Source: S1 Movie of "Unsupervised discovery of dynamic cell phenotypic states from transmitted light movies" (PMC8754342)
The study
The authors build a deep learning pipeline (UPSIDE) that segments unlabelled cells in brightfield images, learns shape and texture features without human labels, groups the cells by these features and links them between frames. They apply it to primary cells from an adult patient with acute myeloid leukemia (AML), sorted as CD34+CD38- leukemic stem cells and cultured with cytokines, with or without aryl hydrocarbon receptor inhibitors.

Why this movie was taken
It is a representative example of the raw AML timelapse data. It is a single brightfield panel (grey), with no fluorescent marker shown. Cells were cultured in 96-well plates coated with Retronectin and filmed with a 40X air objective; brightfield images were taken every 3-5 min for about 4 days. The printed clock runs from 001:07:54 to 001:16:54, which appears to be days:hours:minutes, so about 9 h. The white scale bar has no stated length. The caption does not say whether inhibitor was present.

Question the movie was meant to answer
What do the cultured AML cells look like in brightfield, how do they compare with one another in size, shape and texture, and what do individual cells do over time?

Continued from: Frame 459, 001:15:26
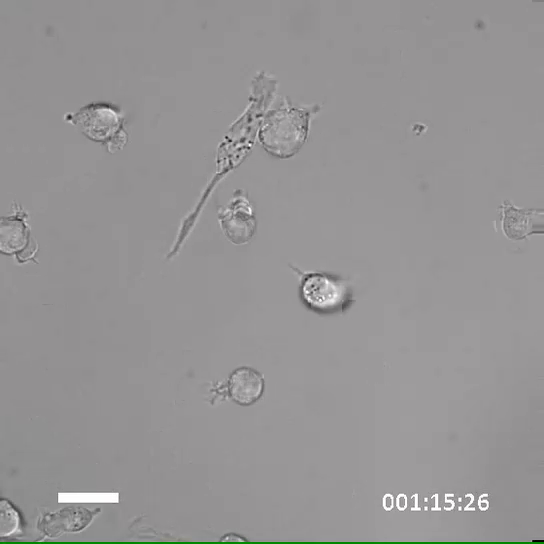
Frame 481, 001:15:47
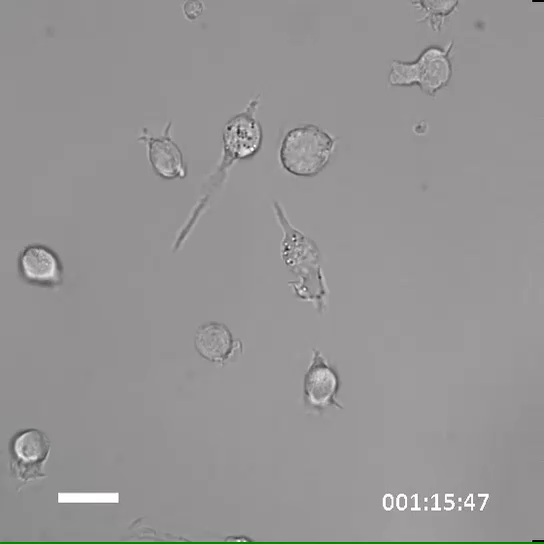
The upper daughter advances, then is reeled back to her own anchor. By 15:35 her body has passed the top cell with her tail tip nearly fixed; by 15:38 the fan has collapsed and she rounds, and between 15:41 and 15:47 the body returns about one body length. Her front probably lost adhesion while tail tension pulled, as in the central crawler at 11:05. The polarity I called strengthened was therefore short-lived.

Two small crawlers reach her tail, and one seems to straddle it at 15:38-15:41 before probably leaving; the tip holds throughout. A side strand appears on the tail, and its middle later looks faint and flattened, but contact cannot be shown to cause this or the recoil.

The lower daughter trails wavy, beaded threads along her old tail line at 15:29, so that tail had probably thinned and slackened rather than been fully reeled in. She settles by 15:35, sprouts processes at both ends within three minutes, and becomes a spindle with one ragged, ruffled end. This active respreading argues against mere tethered drift. The top cell rounds smoothly, then regains small projections, without furrowing.

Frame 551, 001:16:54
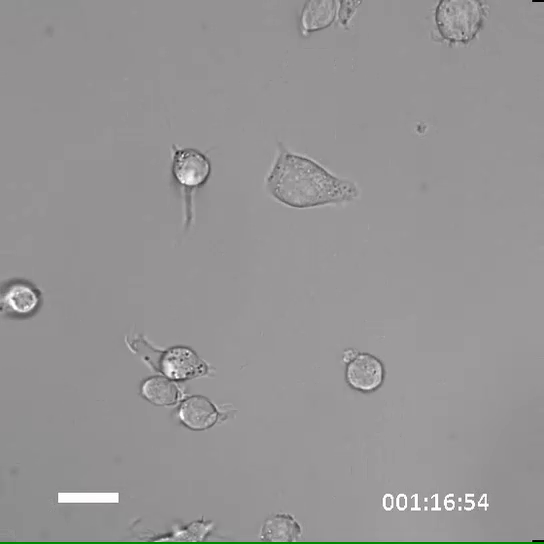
The upper daughter keeps reversing because neither end stays committed as front. By 15:56 her body has moved toward her former tail anchor, which now bears a ragged front, so an adhesive tail can become a leading edge. By 16:21 a smooth lobe occupies that end while granules line up behind it, but she then turns back, fans out at the opposite end by 16:39 and finally rounds, drawn partway back toward her new tail anchor. Contractility probably reeled her in again.

The lower daughter rounds, loses her tail between 16:03 and 16:06 and respreads with several processes. She crawls to one side until about 16:27, then reverses and passes back below her earlier site. Followed by her granules, she is probably the cell touching two smaller ones at 16:54. Those two are already separate cells at 16:48 and approach together, so this is an encounter, not a division.

The top cell sprouts a spike, tapers, becomes ragged, then flattens into a broad, smooth teardrop without furrowing, its footprint about one and a half times that of its rounded state. Probably cortical tension eased and adhesion grew, so its long rounding was most likely a reversible interphase state.

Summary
These AML cells repeatedly switch between gripping, crawling and rounding, usually without dividing. Probably actin protrusions and integrin adhesions to Retronectin spread and anchor them, while myosin contractility detaches, rounds or reels them in. At 07:54 the population already mixes rounded, ruffled and spindle forms. Small cells crawl about a body length or more in three minutes, ruffles mostly leading, and pass through the field, while loose granular bodies drift in parallel with the fluid. Two large granular cells more often remodel around persistent anchors: both round by 09:05 and repolarize by 09:38. The upper one shuttles between two anchored ends, rounds by 12:33 and divides, with a furrow visible at 12:56 and two cells by 12:59. Its daughters respread from about 13:20, separate at 14:06, touch again at 14:15–14:27 and then crawl apart. The upper daughter later advances and recoils repeatedly (15:26–16:54). The lower large cell trails a long, granule-lined tail at 10:56 and is drawn back to its tip by 11:05. It is probably the same cell that settles near the top by 12:03, stays round for long periods from 13:14, and ends flattened without dividing.

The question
The movie answers this partly. It clearly shows what the cells look like: small, smoother crawlers with ruffles and knobs, and larger cells with conspicuous granules, both ranging from sphere to spindle (07:54, 09:38, 10:56, 16:54). It also shows that shape is a temporary state, because cells round and respread within minutes to hours (09:05–09:38, 15:20–15:38). One division is clear (12:33–12:59), about 20 minutes from rounding to furrow. Touching pairs at 08:21 and 16:54 are encounters between cells seen apart beforehand, so contact alone does not identify sisters. Identities remain uncertain for fast crawlers. Without markers, shape and granularity cannot be tied to stemness or differentiation. Unknown inhibitor status prevents any treatment conclusion, and it matters for movement too: in AML cell lines, blocking the aryl hydrocarbon receptor raised motility, and receptor activity varied inversely with non-muscle myosin IIA [PMC11311371].

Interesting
First, anchors outlast polarity. A tail tip can hold while the body recoils to it (11:05, 15:47), a tail can thin and be lost (15:20–15:35, 16:03–16:06), or an anchor can become a front (15:56). Adhesion strength may decide between these. I am fairly sure of the behaviour, not the mechanism; image paxillin and actin, and vary Retronectin density or inhibit myosin or VLA-4/VLA-5.

Second, the top cell stays mostly round for about two hours (13:14–15:11), many times longer than the rounding of the cell that divided, then flattens to about one and a half times that footprint by 16:54 without a furrow. It keeps making arms and relocating meanwhile, so a reversible interphase state is likeliest and mitotic slippage unlikely. Confidence is fairly good; follow H2B with a cell-cycle reporter and measure final DNA content.

Third, both daughters carry granules but behave differently. In other work, blood stem cells can inherit lysosomes unequally, with effects on fate [PMC8124492]. Whether these granules are lysosomes, or were shared unequally, is unknown, so confidence in any fate link is low. Label lysosomes and lipid droplets, quantify inheritance, then track CD34, CD38 and descendants.

